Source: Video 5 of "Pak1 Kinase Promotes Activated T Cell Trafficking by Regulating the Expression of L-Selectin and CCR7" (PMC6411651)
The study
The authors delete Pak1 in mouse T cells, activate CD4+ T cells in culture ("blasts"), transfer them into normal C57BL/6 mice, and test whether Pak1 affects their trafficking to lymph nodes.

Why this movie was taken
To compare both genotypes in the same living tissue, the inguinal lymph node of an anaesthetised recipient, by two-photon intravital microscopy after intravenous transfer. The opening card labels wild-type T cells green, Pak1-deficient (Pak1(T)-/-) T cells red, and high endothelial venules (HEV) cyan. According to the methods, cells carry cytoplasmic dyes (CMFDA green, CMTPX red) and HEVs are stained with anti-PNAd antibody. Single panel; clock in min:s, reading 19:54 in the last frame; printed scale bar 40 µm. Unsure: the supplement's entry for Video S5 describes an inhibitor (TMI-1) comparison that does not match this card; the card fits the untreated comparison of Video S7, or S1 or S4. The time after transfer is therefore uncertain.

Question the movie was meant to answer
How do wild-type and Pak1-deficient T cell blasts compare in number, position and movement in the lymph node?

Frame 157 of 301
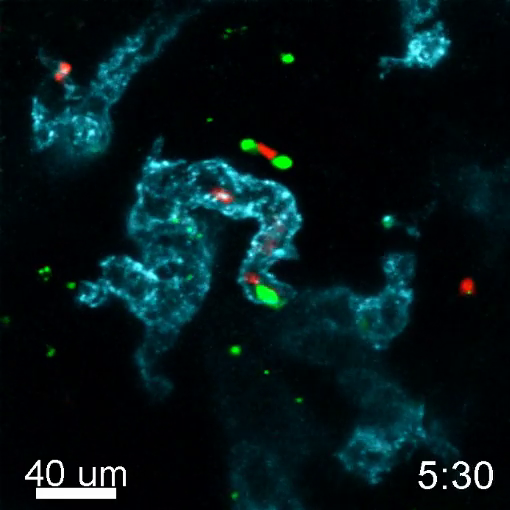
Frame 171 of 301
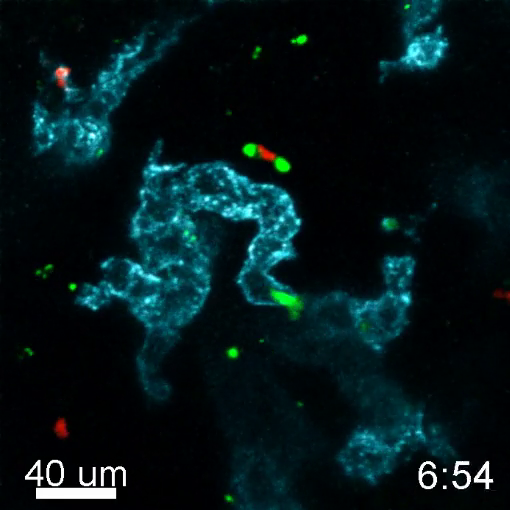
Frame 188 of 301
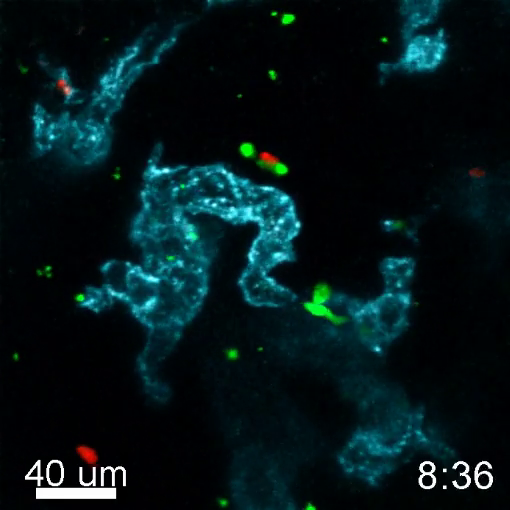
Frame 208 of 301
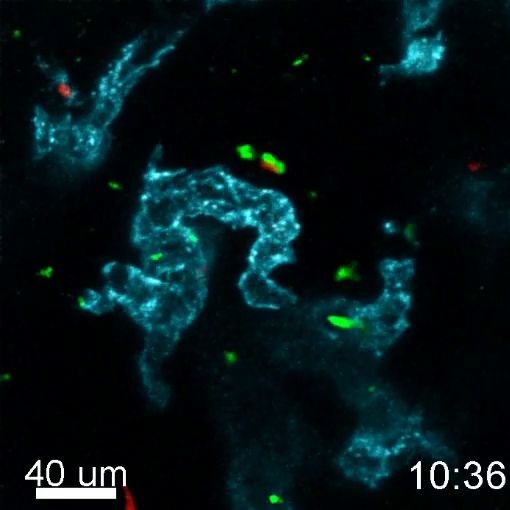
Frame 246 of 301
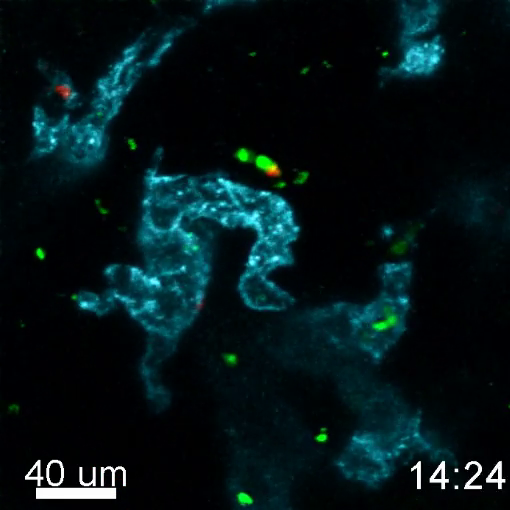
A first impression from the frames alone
A wild-type blast may crawl upstream along the vessel, against the direction in which cells are delivered. The bright wild-type cell moves quickly from the connecting segment into the curved HEV's end at 4:24-4:54, and mutant signals go the same way at 5:12-5:30, appearing in the connecting segment first and over the curved HEV 12-18 s later. If these moves mark the flow direction, the same wild-type cell then crawls the opposite way for about 9 min, back along the connecting segment to the neighbouring HEV. Established knowledge: T cells on ICAM-1 can crawl upstream under shear through LFA-1 in flow chambers. Inference: this could be an in vivo HEV example, and the wild-type cell's resistance to flow would be the property to compare with Pak1-deficient cells. Flow is not labelled, and the cell may be beneath the endothelium, where flow would not act on it.

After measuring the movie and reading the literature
Back-and-forth T cell crawling, flow direction unknown
In one event, a wild-type T cell crawls into the end of a lymph node venule and a green cell, probably the same one, crawls back out along the same segment, but blood flow is not visible, so movement against the flow is not shown.

The untested part comes first: flow direction, shear and luminal position are not visible in this movie, so crawling against blood flow is shown in 0 of 2 legs of 1 event. The movements themselves are real.

A bright green wild-type cell, A, is absent at frame 133 and present at 134 in the weakly stained segment. It crawls left into the end of the curved HEV, about 27 µm in 48 s (34 µm/min). From 5:54 to 15:00 a green cell moves right over about 62 µm at 7 µm/min, onto the neighbouring HEV. Drift is slow and vertical and does not explain this.

Is it the same cell? A second, dimmer green cell, B, moves down the curved HEV from the start and overlaps A near frame 150. Two cells separate later; one leaves into PNAd-free tissue. The rightward cell is closer in size to A (283-296 px, against A 274-363 and B 76-160), and the bright body moves continuously. This counts for the first reader, and I put A turning back at about 65%. Depth changes brightness, so it is not proof.

Which way does blood flow? Leg 1 is crawling and marks no flow. Red signals lie at x=286 and 328, then at 337, then over the curved HEV at 221-270, in three distinct images. The first step is rightward or a different cell; the second is leftward or different cells. Each image is a projection, so one moving cell could appear more than once. Body shapes weakly suggest rightward flow, but one red body does not fit.

Is it in the lumen? Part of the merged signal lies outside the stained outline, but it may belong to B alone. If both legs were intraluminal under steady flow, one of them would have to be upstream, whichever way blood flows. That condition is not established.

Four other movies were opened. Tracking in Videos 1 and 7 gave no clear reversal, with one noisy track unchecked; Videos 2 and 4 were only viewed.

The source paper reports speed, arrest, meandering and transmigration time, not direction relative to flow. The nearest paper I opened, PMC9715433, already shows T cells crawling along HEVs by winding paths, inside and beneath the endothelium, and leaving at shared sites. Upstream crawling is known in flow chambers and brain vessels.

I conclude that this is ordinary crawling along an HEV, with a probable turn and one exit. The specific upstream reading stands at about 10%. It supports no statement about Pak1 or LFA-1. Plasma tracer and a lumen label would decide it.

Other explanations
1. The claim: flow runs leftward and leg 2 is intraluminal and upstream (about 12%). For: A and a red cell appear at almost the same point, (337,316) and (337,318), and red lies over the curved HEV one distinct image later; the rightward cell matches A in size. Against: leg 1 is crawling, not transport, so it marks no flow; the red order is not monotonic (x=286/328, then 337, then 221-270); the cell may be abluminal.
2. Flow runs rightward and leg 1 is intraluminal and upstream, leg 2 downstream (about 8%). For: first red step is +9 or +51 px; arrested bodies are narrow at upper left (skew -0.30, -0.41 green; -0.19 red), as a tethered cell might be. Against: one red body in frame 154 has skew +0.10; shape also follows migration; later red signals are at the left.
Note on 1 and 2: because the legs are opposite in one segment, one of them would be upstream under any steady flow if both were intraluminal. This is logic, not a measurement, and the movie does not show that both were intraluminal.
3. No meaningful flow (about 3%). Against: several red signals come and go within three images.
4. Drift, duplicates or splice (about 2%): do not produce opposite horizontal legs.

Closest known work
Nearest opened: PMC9715433 (passages): popliteal HEVs with lumen and sheath distinguished; T cells crawl in the lumen, then in the perivascular channel, more than half of T and B cells for 50-350 µm, and leave at hot spots; control-antibody path 54 ± 48 µm, meandering index 0.54 ± 0.43, so indirect paths are usual. Same: long crawl along an HEV and local exit. Differs: ours are activated blasts, with no lumen label.
PMC10651737 (review, passages): upstream T cell crawling on ICAM-1 and in autoimmune encephalitis vessels; it cites PMC9715433 among in vivo studies showing random migration. Same: proposed behaviour. Differs: flow was known there (inference from its summary).
PMC6581778 (passages): crawling and transmigration in lymph node HEVs; no flow-direction scoring in the passages found.
Abstract only: PMC6527389 (CD4+ T cells upstream on ICAM-1), PMC5741619 (marginal zone B cells up flow; impaired shuttling without Arhgef6, a Pak-interacting exchange factor; a lead only), both; PMC10503216 (ICAM-2, neutrophil crawling against flow).
Left as new: nothing shown. An upstream HEV example would be new to what I opened, but is untested here.

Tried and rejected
Leg 1 as flow marker: rejected, it is crawling at about 34 µm/min. Red signals as flow marker: fit either direction. Search for more passing cells in the segment: only this one red burst in 162 distinct images; green hits there look like edges of tracked cells or debris. Automated reversal search: the only large green reversal in the segment is the A/B track, which ends on the exiting cell. Drift and duplicates: do not create the legs. My first version treated identity as fully open; the areas of a check favour A turning back, so I changed that.

